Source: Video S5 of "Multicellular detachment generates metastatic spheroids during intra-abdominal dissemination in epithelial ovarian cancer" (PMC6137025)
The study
The authors grow human ovarian cancer cell lines as free-floating 3D organoids, film them live, and use mouse models to ask where the multicellular spheroids found in abdominal fluid (ascites) come from.

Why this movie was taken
It belongs to a set that follows cells at the organoid edge together with a marker of apoptosis. The cells are OVCAR3, a human ovarian adenocarcinoma line; no drug treatment is described. Organoids were made in hanging drops for 24 h, then moved to non-adhesive chambers in medium with 20% methocel, not embedded in matrix. Grey is transmitted light (DIC); red is CellEvent Red dye (2 µM), a fluorescent marker for active caspases 3 and 7. Single panel, confocal microscope, 20x objective. The methods give one image every 10 min for 15-22 h; this 43-frame file is probably an excerpt, and no clock or scale bar is visible in the two frames checked.

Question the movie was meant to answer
Do cells leave the organoid, alone or in groups, and does the caspase signal change in them, and if so when?

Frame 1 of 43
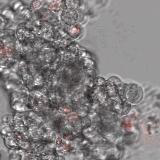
OVCAR3 carcinoma cells, brought together in a hanging drop, hold one another through cell-cell adhesion, which in epithelial cancers of this kind rests largely on cadherins; this line expresses E-cadherin [PMC9977464]. With no matrix or adhesive floor, those contacts are the main thing keeping a rim cell in the organoid, and contact is also a likely survival signal, since detached epithelial cells often die by anoikis. The experiment asks whether cells or clusters nonetheless leave, as ascites spheroids might, and whether they activate caspases before or after doing so. CellEvent reports executioner caspases 3 and 7: they cut its peptide, freeing a dye that fluoresces on DNA. Because the product persists, signal marks caspase activity past or present, not necessarily a death in progress.

The organoid is now cohesive but lobed, with individual rounded cells bulging from its rim, including a large, smooth, unlabelled one still attached at the tip of a side lobe. Most cells lack signal. Caspase-positive cells are scattered: one bright at the rim in the notch between lobes, others within the mass, and another at the side lobe's edge near blurred, faintly labelled material, possibly shed earlier. So some apoptosis precedes filming, at the rim and in the mass alike. Unlabelled bodies also lie out of focus just off the upper lobe; whether they are attached above or below this plane or already free cannot be told. One frame cannot show whether any cell is leaving.

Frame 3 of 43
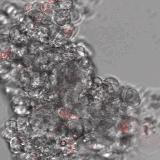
The organoid behaves as a cohesive but deformable tissue over this nominal 20 minutes: its cells shift together and no cell or cluster visibly leaves. The upper lobe swings away from the open medium and the side lobe draws slightly inward, while cells along the opposite flank move the other way, so the mass is turning and deforming rather than simply drifting. Actomyosin tension passed across cell-cell contacts could do this, but so could slow settling or rolling of an unanchored organoid in viscous methocel.

The large unlabelled cell at the side lobe's tip stays attached and caspase-negative. The caspase-positive notch cell also travels with its neighbours, so caspase activation has not promptly expelled it. Its signal dims while a patch deep in the mass looks stronger, but turning through the focal plane could explain both, and they do not establish a change in caspase activity.

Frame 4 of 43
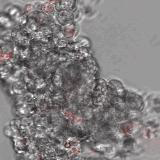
The organoid stays cohesive: over this nominal 10 minutes it carries its rim cells along, and none visibly leaves. The side lobe now moves outward, reversing its earlier inward draw, and the deep caspase-positive patch and opposite flank shift the same way. The upper part moves less, so the mass is still turning or deforming. This reversal weakens sustained contraction of the side lobe as the explanation for the earlier movement; passive rocking of an unanchored organoid now seems at least as likely, though fluctuating tension remains possible.

The notch cell stays attached, with its signal inside a clearer rounded outline, so it has kept its cell-like form despite present or past caspase activity. The large side-lobe cell remains attached and unlabelled; its blurred, flatter contour probably reflects a change in focal plane. The deep patch moves and changes shape with its surroundings, giving no clear evidence of new caspase activation.

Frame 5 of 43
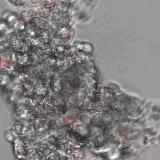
The organoid still moves as one connected tissue, and no cell or cluster visibly leaves. Caspase-positive and unlabelled cells shift largely together toward the side-lobe end, though the notch cell travels less than the far flank. Such a broad shift over a nominal 10 minutes fits drift or rocking of an unanchored organoid better than independent crawling, with some turning or deformation.

The clearest local change is an unlabelled rim cell just beyond the notch: its smooth, rounded end now projects farther into the medium, and it has moved outward relative to the caspase-positive notch cell. Its base remains attached. Loosened lateral contacts or a cortical bulge could produce this, but so could rotation bringing its profile into view, so it is not yet shedding. The notch cell stays rounded and attached; its signal now covers more of its profile, which a focal shift could explain. The large side-lobe cell remains attached and caspase-negative.

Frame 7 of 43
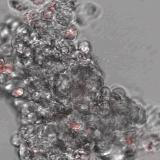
The clearest candidate for new caspase activity is a small, compact body on the far flank: CellEvent signal is absent there at frame 5, faint at frame 6 and bright by frame 7. A rise over a nominal 20 minutes could be executioner caspases switching on in a dying cell, its compact form fitting apoptotic shrinkage. However, the organoid is still shifting and deforming, so an already labelled body could have turned into focus. It stays against the mass, so signal has appeared without visible shedding.

The unlabelled cell beyond the notch rounds up and its sideways projection shortens while its base holds, which weakens early detachment and favours a reversible cortical change or a turned profile. Rounded, unlabelled cells now bulge where the side lobe joins the main mass, and another beyond the upper lobe stands out more clearly; none has visibly left. The notch cell remains attached, its brighter, more concentrated signal compatible with refocusing.

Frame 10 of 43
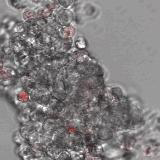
The far-flank body now strengthens the case for a caspase-positive cell dying in place. Over a nominal 30 minutes, CellEvent signal spreads from part of its profile to nearly all of it, while its outline becomes round and distinct and it stays against the mass. Continuing executioner-caspase cleavage would build up dye this way, but its optical texture changes too, so refocusing probably contributes. It is now about as large as nearby rim cells, so the shrinkage suggested earlier is doubtful.

The unlabelled cell beyond the notch stays caspase-negative and rounds up against a narrower-looking base, perhaps as cortical tension outcompetes adhesion, but it has not left. Faint signal appears in tissue just beneath it, too weak to call activation. The notch cell dims yet stays attached; because cleaved dye persists, that probably reflects focus. Bulges at the side-lobe junction partly blend back, so rounding there need not lead to shedding.

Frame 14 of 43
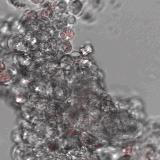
The unlabelled cell beyond the notch changes its surface while still attached: its smooth, rounded cap breaks into several refractile lobes over this nominal 40 minutes. Blebbing, as actomyosin pressure lifts weakly anchored membrane from the cortex, could do this. It can accompany apoptosis, but the cell shows no CellEvent signal; turning could also expose a lumpier side. Beside it, a clear, lens-shaped blister or medium-filled gap emerges and persists, its nature unresolved.

A cell just beneath the notch cell rounds into clearer view with weak signal. Some was already present, so new activation is unproven. The notch cell remains labelled and attached.

The far-flank body dims, brightens, then dims again as its optical texture changes. Its earlier rise therefore cannot be read as steady caspase cleavage; refocusing is the simpler explanation, although late dye leakage is possible. Unlabelled cells along the upper lobe shift outward, but their connections are unclear, so no departure is established.

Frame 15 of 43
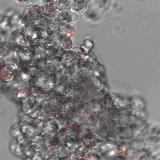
The organoid is again turning and deforming as one tissue, and no cell visibly leaves. Over this nominal 10 minutes the far flank and the deep caspase-positive patch travel clearly toward the upper lobe, the notch cells move less, and the side lobe's tip hardly moves. An unanchored mass rocking in methocel would do this, though internal tension could contribute.

The lobed, unlabelled cell beyond the notch narrows into a short stack of refractile bodies but keeps its base. Continued blebbing or fragmentation could produce this, as could a side-on view. The clear blister beside it gives way to a faint, textured contour, so it may have collapsed, or turning may have replaced it with a neighbouring cell.

CellEvent signal strengthens in tissue just beneath the lobed cell, but patches in the deep mass and near the side lobe's base also brighten. Such scattered, simultaneous gains during movement fit refocusing better than coordinated caspase activation. The notch cell and its neighbour remain labelled and attached.

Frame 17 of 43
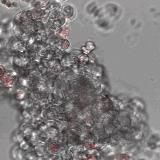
A small group of unlabelled cells now lies clear of the upper lobe, the best candidate so far for collective detachment, but its origin is doubtful. Over this nominal 20 minutes medium opens between the group and the nearest rim cell, mainly because the group moves outward by about one cell width while the lobe swings back by less. Two of its three bodies were already recognisable several frames earlier, just as far out of focus and in the same arrangement beside the lobe, so the group may have been free, or held only above or below this plane, before the gap appeared. No connection to the rim is seen to stretch or break. The bodies hold together, probably through retained cell-cell adhesion, and travel in the same general direction as the loose bodies nearby, suggesting drift with the medium rather than crawling. The group shows no CellEvent signal, although its position outside the focal plane could hide some.

The notch cell keeps its signal but changes from round to wedge-shaped, tapering into the mass, perhaps through pull on a remaining contact or a turned profile. It and its labelled neighbour stay attached, as does the lobed cell, so neither caspase signal nor lobulation has yet led to visible shedding.

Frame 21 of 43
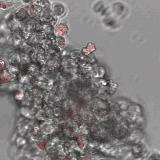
The lobed cell beyond the notch now gives the strongest case for apoptosis beginning at the rim: over this nominal 40 minutes, CellEvent signal builds from a faint trace, mostly over the last two frames, to cover most of its profile. Its outline stays sharp throughout, so refocusing explains this gain less well than earlier ones. Its lobulation came before obvious signal, supporting apoptotic blebbing; caspase-3 can drive blebbing by cleaving ROCK1, and detectable dye probably accumulates later. The cell still touches the rim, so here caspase activation precedes any visible departure.

The notch cell loses its tapered inner end and becomes round, granular and strongly labelled, as if a contact had retracted, though a turned profile remains possible. It and its labelled neighbour stay attached. Unlabelled cells toward the side lobe newly bulge outward, one beside refractile, bleb-like bodies.

The free group keeps its arrangement and shows no signal as its distance from the upper lobe grows, fitting cohesive drift; its origin is still unknown.

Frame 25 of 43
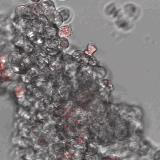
A second rim cell may be entering the blebbing-then-caspase sequence suggested by the lobed cell. Toward the side lobe, the cell beside the bleb-like bodies still projects without clear CellEvent signal through most of this nominal 40 minutes. Its projection then draws in, and a small, compact labelled profile appears among the refractile bodies over the last two frames. Actomyosin contraction followed by executioner-caspase activation would fit, but the nearby tissue is also moving, so a labelled neighbour could have turned into view.

The lobed cell keeps its signal while narrowing to two stacked lobes, consistent with continuing apoptotic shrinkage or fragmentation, yet it still touches the rim. The notch cell stays round, granular and attached. Its neighbour keeps a weak signal that fluctuates and ends more diffuse, without the bright spots seen at the start; movement through the focal plane explains this well enough. Caspase-positive cells can therefore linger at the rim.

The free group keeps its arrangement and moves outward by about another cell width, most of it in the first 20 minutes, then nearly stops. It shows no visible signal.

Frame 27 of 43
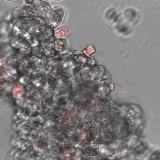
The lobed cell beyond the notch draws its two stacked lobes into one compact, angular body over this nominal 20 minutes, retaining CellEvent signal and contact with the rim. Actomyosin could be pulling a bleb back in or shrinking the dying cell, but a turned view could also overlap the lobes, so lasting fragmentation is less secure than it looked.

The notch cell stays granular and labelled, moving with the upper lobe as it swings away from the medium. Its neighbour's patchy signal flickers while its interior becomes more refractile, as focus or redistribution of dye would produce. The possible second blebbing cell stays weakly labelled rather than brightening, so it gains no support as a fresh activation. On the far flank, a labelled cell becomes rounder and brighter, its signal rising about one and a half times. The moving tissue could have brought it into focus, but the lobed cell gains less over the same interval, so the change is not simply shared by every labelled cell.

No rim cell visibly leaves. The free group keeps its arrangement and shifts with nearby loose bodies, still fitting cohesive passive drift.

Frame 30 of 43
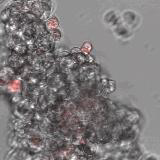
The far-flank cell gives the clearest caspase change over this nominal 30 minutes: its CellEvent signal rises by about half and spreads over a larger, rounder profile, while the lobed cell's signal stays nearly level. Executioner caspases cleaving more dye in a dying cell would do this, and the contrast between the two cells excludes a general brightening. Turning into the focal plane could add to it, since this flank is still moving. The cell stays against the mass.

The caspase-positive pair at the notch stays attached while the upper lobe swings farther from the medium, so even this bending does not shake these probably dying cells off. The two keep their spacing and ride with the lobe as the notch opens, and the neighbour rounds out with signal over more of its profile.

The lobed cell keeps its foothold, but its outline goes from angular to round, back to angular, then upright and oval. Its cortex may still be contracting and relaxing, or turning may expose different sides; either way, its earlier compaction was not steady apoptotic shrinkage.

The possible second blebbing cell loses its weak signal while its refractile, bleb-like bodies become clearer, so caspase activation there is not established.

No rim cell visibly leaves; the free group stays together and unlabelled, barely moving.

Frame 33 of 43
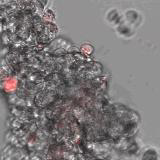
The far-flank cell keeps gaining CellEvent signal: over these nominal three 10-minute steps it rises by about two thirds until it fills a large, rounded profile. The lobed cell's signal is unchanged meanwhile and the notch pair's falls, so this is local to the cell. Continued executioner-caspase cleavage is now the better reading, since the gain is sustained, though motion through focus may still add to it. The cell remains against the mass.

The caspase-positive pair at the notch loses its two rounded profiles and lies flatter against the upper lobe, its signal patchier, over the last two steps. Renewed contact or pull from neighbours could draw these cells in, but rotation could also hide their outer faces; neither shows expulsion. In the notch below them, a smooth-edged, granular, unlabelled bulge expands into the medium. It could be swelling cells, or tissue rolling into focus.

The lobed cell becomes rounder, with signal concentrated toward its base and a clearer cap outside. A bleb that excludes DNA-bound dye would look like this, still attached.

The possible second blebbing cell's projection again draws in as weak label appears. This pairing, seen before, could be a labelled part turning through focus or repeated contraction of a dying cell. The free group keeps its arrangement, still unlabelled, and no cell visibly leaves.

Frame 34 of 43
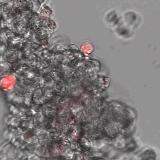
The lobed cell becomes a compact, nearly spherical body with CellEvent signal across almost its whole profile, joined to the rim only at a narrow, refractile foot. The clear cap seen outside the signal at frame 33 is gone. Its cortex may have pulled a bleb back in, or the cell may have turned its labelled part to face us. The narrow foot suggests little remaining adhesion, but it has not detached, and one brighter frame does not show renewed caspase activity.

The smooth bulge in the notch fades to a faint, blurred contour, so swelling now looks unlikely and tissue rolling through focus fits better. The notch pair likewise regains rounded profiles with weak signal, so its flattening was probably also a turned view. The far flank and side lobe shift toward the upper lobe, as expected if the unanchored organoid is still turning.

The free group stays together and unlabelled, and no rim cell visibly leaves.

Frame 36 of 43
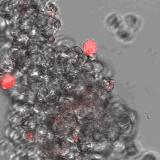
The lobed cell brightens sharply while still on the rim: over this nominal 20 minutes its CellEvent signal more than doubles, rising at each step until it fills the whole profile. The notch pair dims and the far-flank cell, already bright, gains only slightly, so a general change in illumination is unlikely. Continuing caspase cleavage or nuclear condensation could do this, and refocusing may contribute. The cell also becomes taller rather than smaller, and its refractile interior loses contrast. That does not fit simple shrinkage; late swelling, as in the secondary necrosis that can follow caspase-3 activation in other cells [PMC5216131], or a turned view is possible. Its narrow, refractile foot persists, so even strong caspase signal has not yet meant release.

The compact rim cell toward the side lobe and one deep in the mass also look more strongly labelled, perhaps helped by tissue moving through focus. The upper lobe now swings back toward the medium, carrying the notch pair with it, a reversal that suits passive rocking.

The free group stays together and unlabelled and drifts slightly closer to the lobed cell, so its earlier separation was not steady, directed departure.

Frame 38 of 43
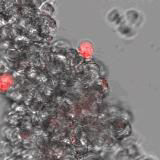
The lobed cell goes from tall to nearly round while staying strongly labelled and attached, and it is now wider across than when it was compact an hour and a half earlier. Late swelling of a dying cell therefore remains likely, with a turned view accounting for the change from tall to round.

The compact rim cell toward the side lobe also gains CellEvent signal again, by roughly a third, while nearby tissue moves only a little. Since its label has now grown over several successive frames, caspase activation there is becoming more plausible, although a focal shift still could contribute.

A cell within the side lobe is a new candidate, but its timing is uncertain. Signal is absent there at frame 36, appears faintly at frame 37, and by frame 38 sits in part of a sharply outlined, rounded cell without clearly brightening further. The outline sharpens as the signal appears, so an already labelled cell turning into focus is at least as likely as fresh caspase cleavage. The deep labelled cell toward the far flank dims meanwhile, as expected if the tissue is turning.

The upper lobe swings away from the medium again, carrying the notch pair, whose label fades. No rim cell visibly leaves. The free group stays together and unlabelled; its gap from the lobed cell widens again as both shift, consistent with passive motion.

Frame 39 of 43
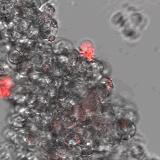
The organoid swings toward the medium as a connected tissue, and no rim cell visibly leaves. The side lobe's rounded cell and the compact labelled rim cell shift together over this nominal 10 minutes. The side-lobe cell's signal stays confined to part of its profile without clearly building, so it gains no support as a fresh caspase activation.

The lobed cell changes from nearly round to taller and narrower, with CellEvent signal densest toward its base, but it keeps its foothold. Another change of shape without shedding fits cortical contraction or turning better than progressive shrinkage. The far-flank labelled cell also elongates and does not follow nearby tissue toward the medium, so its contacts may be stretching; it is only partly in view, and release is not shown.

At the notch, a small, round labelled body sharpens. It could be an apoptotic fragment, but faint label was already there, so refocusing is likely.

The free group keeps its arrangement and shifts in roughly the same direction as the rim, again suggesting drift. A small blurred body now appears beside it, its origin unseen.

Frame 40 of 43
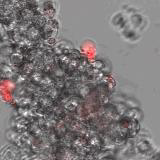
The lobed cell broadens into a smooth, weakly labelled cap above a base dense with CellEvent signal, still on its foot. It is now about a quarter wider than when it was compact, and the cap has little internal contrast. Swelling of the dying cell, with a fluid-filled blister that excludes DNA-bound dye, fits this well; dye glow and blur from outside the focal plane could contribute. It is not shrinking as it dies.

The far-flank labelled cell moves back with the organoid toward the medium over this nominal 10 minutes, and a tapering, labelled stalk now joins it to the mass. Retained adhesion would carry a caspase-positive cell along this way. Its failure to follow the tissue at frame 39 was therefore probably a lag or a turned view rather than early release, though some stretching of the contact may have contributed. The side-lobe cell's signal shrinks to a compact spot as the cell moves outward, so it still gives no sign of building caspase activity.

The free group hardly moves while the side lobe and rim shift, as expected if no adhesion now ties it to the organoid; it remains unlabelled. No rim cell visibly leaves.

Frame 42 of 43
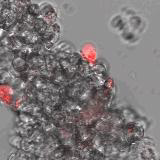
The far-flank caspase-positive cell may be losing its tether. Its labelled stalk first condenses into a spot at the mass end. By the end of this nominal 20 minutes, a separate labelled body sits on the mass, with a gap between it and the cell, which has shifted outward. A stretched apoptotic cell could leave a fragment behind like this. A labelled neighbour turning into view could look the same, and the cell is only partly in view, so the stalk at frame 40 was not secure proof of lasting adhesion, and release is not shown.

The lobed cell keeps its foot and smooth cap, riding inward with the rim. The compact rim cell's signal gathers into a smaller, brighter patch, through condensation or a turned profile. The side-lobe cell's spot still does not build, and the small notch body's label fades, supporting refocusing over a new fragment.

The free group stays together and unlabelled. Another blurred body appears off the upper lobe, its origin unseen.

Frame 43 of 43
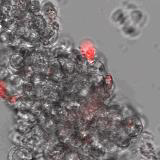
The organoid ends the movie with its caspase-positive cells still on board. Over this nominal 10 minutes the far-flank labelled cell and the body beside it move outward together, and the gap between them narrows to a thin labelled bridge. The tether loss suggested at frame 42 therefore loses support: retained contact or a turned view fits better, though the cell is now mostly out of view.

The lobed cell keeps its foot, with CellEvent signal dense at the base beneath a paler, swollen cap. It has stayed on the rim for about 220 nominal minutes since its clear label at frame 21, so executioner-caspase activity has not released it promptly. The compact rim cell's signal spreads again rather than condensing further, but its total has roughly tripled since frame 34 with almost no reversals. A steady gain of this kind favours caspase activation there over chance refocusing, without proving it.

The free group, still together and unlabelled, shifts much as the rim does, consistent with shared drift. In this excerpt, then, labelled cells stay attached while the only clearly free group shows no caspase signal, but its origin was never seen.

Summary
OVCAR3 cells, without matrix or floor, probably depend on cell-cell adhesion to stay in the organoid. CellEvent reports executioner caspases 3/7 but persists after cleavage, so it marks past as well as present activity. Some cells were already labelled at 0 min. Throughout the nominal 420 min, the organoid turned and deformed as one connected mass, probably by passive rocking, so brief signal changes could be refocusing.

The clearest sequence occurred in one rim cell beyond the notch. Unlabelled and rounded at about 90 min, it became lobed, possibly blebbing, by 130 min. It gained clear caspase signal at 180-200 min, held roughly level from 210 to 320 min, then brightened more than fourfold by 350 min. It became about a quarter wider, with a pale cap, and still held the rim at 420 min. A far-flank cell brightened about fivefold between 240 and 350 min, mostly while the first cell was level. A compact rim cell's weak signal roughly tripled from 330 to 420 min. Both stayed against the mass, apart from a doubtful gap beside the far-flank cell at 410 min.

An unlabelled group of about three bodies parted visibly from the upper lobe between 140 and 160 min, moved about two cell widths outward by 220 min, then nearly stopped.

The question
The movie answers this partly. Caspase signal clearly rises in cells that have not left: the lobed cell gains label in frames 19-21, jumps in frames 34-36 and remains attached at frame 43; the far-flank cell builds in frames 25-36. Activation therefore need not follow detachment, nor cause release within about 220 min.

Departure is less certain. The authors title this clip single detachment, and the lobed cell on its narrow foot is the nearest candidate, but no gap ever opens beneath it. Frames 15-17 show a gap widening beside the unlabelled group. Two of its bodies were already beside the lobe, equally out of focus, by frame 12 and probably earlier, so it may already have been free. The group gains no visible signal, but its lack of focus could hide low caspase activity.

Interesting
1. The lobed cell changed shape about 50-70 min before clear signal. Actomyosin blebbing might precede apoptosis, or dye detection might lag behind caspase activity. Confidence is moderate for the order, low for the cause. Z-stacks with a membrane marker and a faster caspase FRET sensor, with and without ROCK or caspase inhibition, would separate these.

2. The lobed cell's label came in two steps, and it widened around the second instead of shrinking. Secondary necrosis, in which caspase-3 can open gasdermin E and swell the cell [PMC5216131], might explain this; so might a focal shift. Confidence is high for two steps in displayed signal, moderate for widening, low for cause. A membrane-impermeant DNA dye with Z-stacks would test it.

3. This strongly labelled cell kept a narrow foot on the rim for hours. Residual junctions may retain dying cells, or methocel may slow their release. Confidence is high for retention of this cell, low for mechanism. Imaging tagged E-cadherin, disrupting junctions by calcium chelation, and varying methocel or applying gentle flow would test it.

4. The free group kept its arrangement, without visible signal, for about 260 min. Mutual contact may protect it from anoikis; in another model of ovarian cancer lines, collectively detached spheroids had less caspase activity per cell than aggregates of single cells [PMC9977464]. Confidence is moderate for cohesion, low for survival. Tracking single cells and clusters in focus with viability and caspase markers, then testing regrowth, would help.

